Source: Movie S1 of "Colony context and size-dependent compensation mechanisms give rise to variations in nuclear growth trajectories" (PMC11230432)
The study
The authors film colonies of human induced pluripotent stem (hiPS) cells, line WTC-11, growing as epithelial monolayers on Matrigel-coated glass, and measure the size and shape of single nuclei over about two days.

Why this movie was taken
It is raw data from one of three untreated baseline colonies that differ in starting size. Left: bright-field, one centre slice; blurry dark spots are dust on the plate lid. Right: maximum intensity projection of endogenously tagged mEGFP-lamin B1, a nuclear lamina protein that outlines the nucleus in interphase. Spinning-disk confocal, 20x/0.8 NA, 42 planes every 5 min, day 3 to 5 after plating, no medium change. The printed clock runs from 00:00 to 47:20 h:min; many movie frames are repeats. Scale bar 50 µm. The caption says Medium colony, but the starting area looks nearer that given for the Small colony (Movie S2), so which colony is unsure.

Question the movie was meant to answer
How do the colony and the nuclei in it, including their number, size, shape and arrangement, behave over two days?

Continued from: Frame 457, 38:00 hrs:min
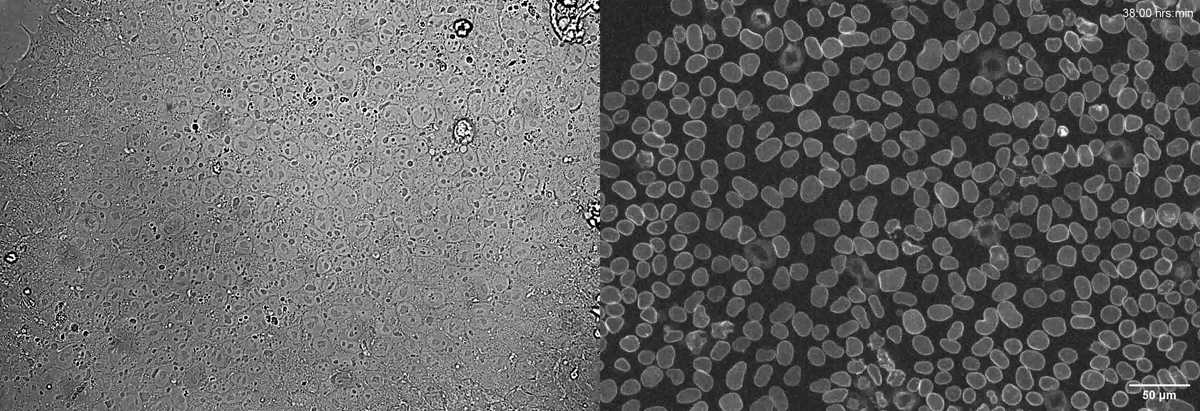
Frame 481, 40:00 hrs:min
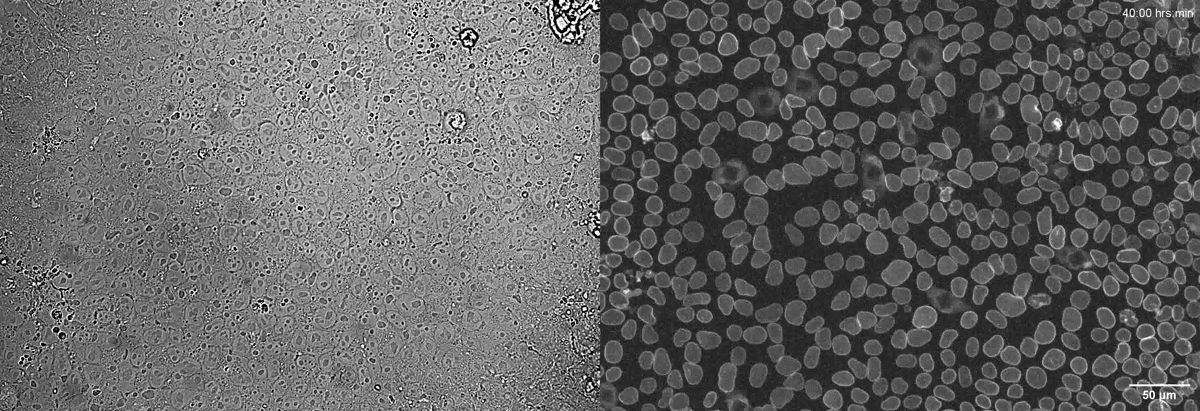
The colony is now closing its last visible open matrix while asynchronous division continues. At the upper left, texture fills the corner by 40:00, and nearby nuclei drift roughly 20 µm outward, so traction at a front beyond view probably still pulls on the linked sheet. Nuclear spacing looks similar; true colony area can no longer be read.

In the upper-left interior, three nuclei (two smooth, one creased) at 39:20 are crumpled or bright-rimmed at 39:40 and lamin B1 haze around dark centres by 40:00. Near the right edge, the large nucleus that stayed creased for hours finally disperses at 38:40. Its oversized haze lasts about 45 minutes, then breaks at 39:25 into several blurred bodies, and at least three small, unequal, misshapen nuclei lie there by 39:40. A multipolar division of a probably polyploid cell would explain this, though neighbouring cells may contribute some of these nuclei.

Crumpling alone can mislead: near the left border, a small, crumpled nucleus at 39:20 instead compacts into bright specks beside granules by 40:00, probably apoptosis. Dispersal into haze marks mitosis, whereas compaction suggests death. The refractile cell at the upper right shrinks around its still-intense lamin body, supporting apoptosis.

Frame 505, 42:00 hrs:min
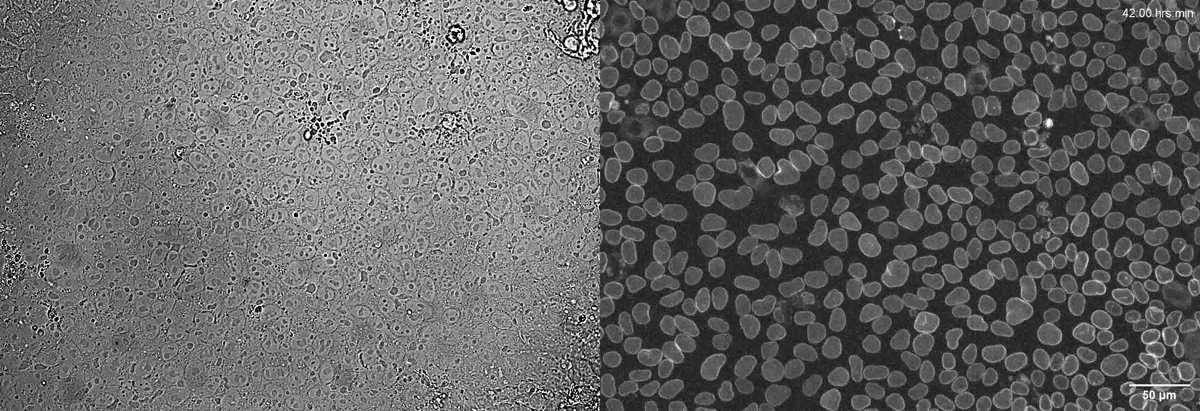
The sheet is still being drawn toward its upper left while division refills it, and crowding is building locally at the opposite corner. Lamin-bright debris and adjoining nuclei near the left border drift roughly 35 µm up and left, but a row of touching nuclei farther in moves only about 10-15 µm. That gradient means stretching, probably from traction at the hidden front. By contrast, nuclei at the lower right become smaller, brighter-rimmed and overlapping from about 40:40, perhaps because spreading there is blocked.

The hazes seen at 40:00 give small nuclei by 40:40. One pair is still blurred at 40:20, then rimmed, and rounder and farther apart by 41:00. A nucleus touching dying debris crumples at 41:00 but disperses into haze by 41:20, supporting dispersal as the sign of mitosis. Another nucleus, in the row, loses its rim between 41:40 and 42:00.

Death continues: granules gather near the upper centre by 41:40, and the upper-right refractile cell breaks into scattered debris by 42:00, leaving a compact lamin body.

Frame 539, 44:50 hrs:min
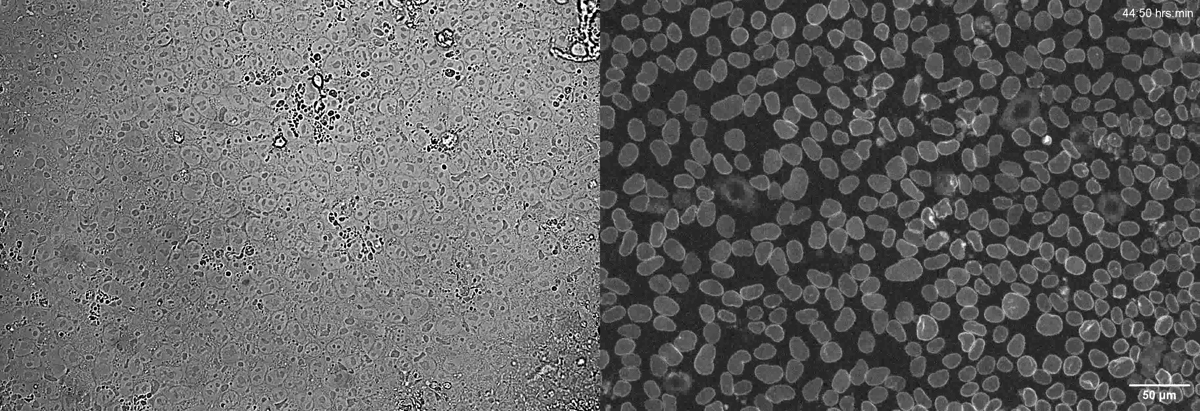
Cell death is now gathering into larger clusters within the sheet while division continues around it. Granules at the upper centre grow from a small patch into a broad field: a refractile body appears by 42:55 and a second nearby by 43:25. Beside them lamin B1 collects into specks and bright crumples, probably apoptotic fragmentation. A similar cluster forms near the centre by 44:20-44:50. Ageing medium or local crowding could contribute, but neither is tested. Several bordering nuclei become dented yet keep continuous rims, perhaps because extruding or engulfed debris presses on them.

Mitosis still occurs among the debris: a haze at 42:55 becomes two blurred bodies by 43:25. To its right, an unusually large nucleus is smooth until 42:55, folds by 43:25, then loses its rim by about 44:05. It is still an oversized haze around a dark centre at 44:50, 45 minutes later, when most cells here have already formed daughters; this suggests a slow mitosis, perhaps of a polyploid cell. The upper-right lamin body and adjacent debris shift about 15 µm downward, so the earlier upper-left pull is not uniform.

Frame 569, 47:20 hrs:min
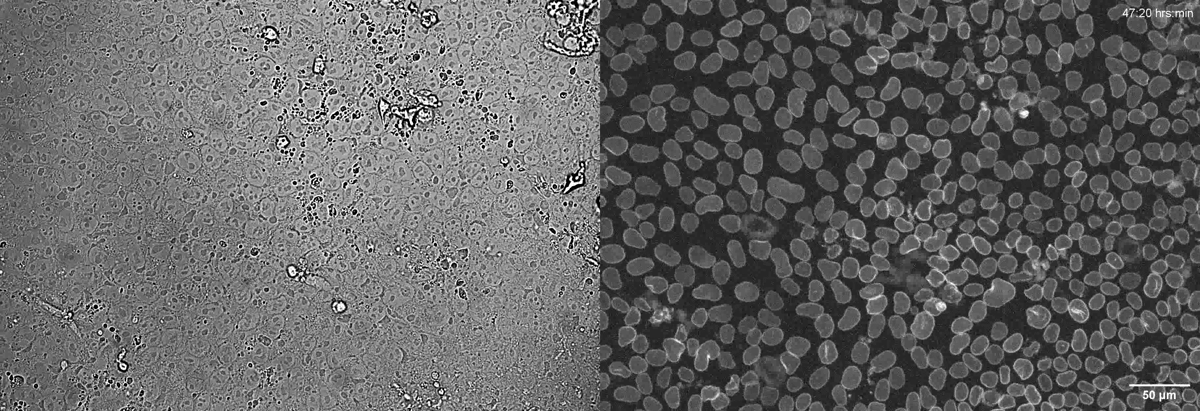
The sheet is now losing cells at several sites while it keeps dividing, and its largest cells divide badly. The oversized haze at the upper right stretches by 45:00 and splits in two at 45:05, an hour after its lamina dispersed. One product forms a lumpy nucleus by 45:15, then breaks into lamin-positive vesicles by 45:40, probably dying after a faulty division; the other becomes hard to follow among debris.

Two other very large nuclei, perhaps also polyploid, differ. One slowly indents, smooths by 46:40, crumples at 46:50 and becomes haze around a dark centre. By 47:20 the haze has spread and lost that centre, but with only half an hour elapsed its outcome is open. The other folds at 46:05-46:30, smooths by 46:55 and indents again by 47:20, so folding is reversible.

Right of centre, lamin-bright flecks of dying cells lie against two mitotic hazes with dark centres at 46:15, and small nuclei lie there by 46:45, so death and division are intermixed. A refractile cell with a compact, intense lamin B1 body appears in the lower interior by 45:15 and persists. The upper-right lamin body moves about 25-30 µm up and left, suggesting renewed, uneven pull. Nuclei at the lower right stay small and crowded.

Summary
Human iPS cells in this colony act as one cohesive epithelial sheet. Edge cells pull outward, probably by actin protrusion and integrin traction, while asynchronous division adds nuclei and death removes some. The colony began as a packed island about 200 µm across. By 06:00 it had spread faster than it added nuclei, loosening its interior. It packed briefly until 08:00, had elongated to the upper field limit by 12:00, and around 16:00 joined nuclei entering from the upper right. From about 18:00 to 36:00 it widened, filled its bays and stretched toward opposite borders, with rim nuclei keeping pace with the edge. Spreading outran division slightly but steadily, so density fell by about half from 00:00 to 36:40, then recovered a little once the field was full. Visible open matrix was gone by 40:00. Mitotic cells dispersed lamin B1 into haze around a dark centre, and small rimmed daughter nuclei usually followed within about 35 minutes; some very large nuclei took 45-60 minutes and gave abnormal products. Cells died in small clusters from about 05:30, including in the interior, and in larger clusters after 42:00. Late nuclei stayed small and crowded at the lower right, while the sheet elsewhere kept shifting unevenly.

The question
The movie answers much of it. Nuclei in view rise from about 114 at 00:00 to 228 at 18:00, 280 at 22:10 and nearly 480 at 47:20, while the territory grows from about 22,000 to 88,000 µm² by 22:10. After that, fixed framing and possible merging hide true colony size and total number. Nuclei start small, rounded and close-packed; median projected area rises from about 130 to 180 µm² by 34:20, then levels off. Sizes become more varied, and strongly elongated nuclei rise from about 9% to 26% by the end. Arrangement stays a disordered sheet, but crowding returns at the lower right. Projections give no height, but the paper's height-coloured segmentation of this same colony does: median height falls from about 9 to 5 µm. Rim nuclei start lower than interior ones (about 7 against 9 µm), whereas late on the crowded lower right is tallest (about 6.5 µm). So much of the gain in projected area comes with flattening; separating it from volume growth still needs tracked volumes. The companion labels disagree on whether this is the Small or Medium colony.

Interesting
1. Death clusters grow late in the interior (42:00-47:20), with granules, refractile bodies and lamin fragments, after smaller clusters from 05:30. A second baseline colony also shows scattered granular debris late, so ageing medium or crowding is plausible, as are signals from dying neighbours. I am fairly sure of the late clustering, unsure of the cause. A caspase-3 reporter, with and without medium changes and at several densities, would test it.

2. Some very large nuclei, perhaps polyploid, divide slowly and badly. One dispersed at 38:40 and gave at least three unequal bodies by 39:40; another dispersed at about 44:05, split at 45:05, and one product fragmented by 45:40. I am fairly confident of the sequence, less so of polyploidy or multipolar spindles. A DNA marker, tubulin marker and DNA-content measurement would help.

3. Nuclei often crumple within about ten minutes before lamina dispersal, yet one crease lasted hours before its nucleus dispersed, and another large nucleus folded, smoothed and folded again (46:05-47:20). Abrupt folding may reflect dynein pulling on the envelope, and stable folds mechanical confinement or excess lamina in large nuclei. I am confident of the two behaviours, less so of their causes. Centrosome and tubulin markers plus dynein or CDK1 inhibition could separate them.

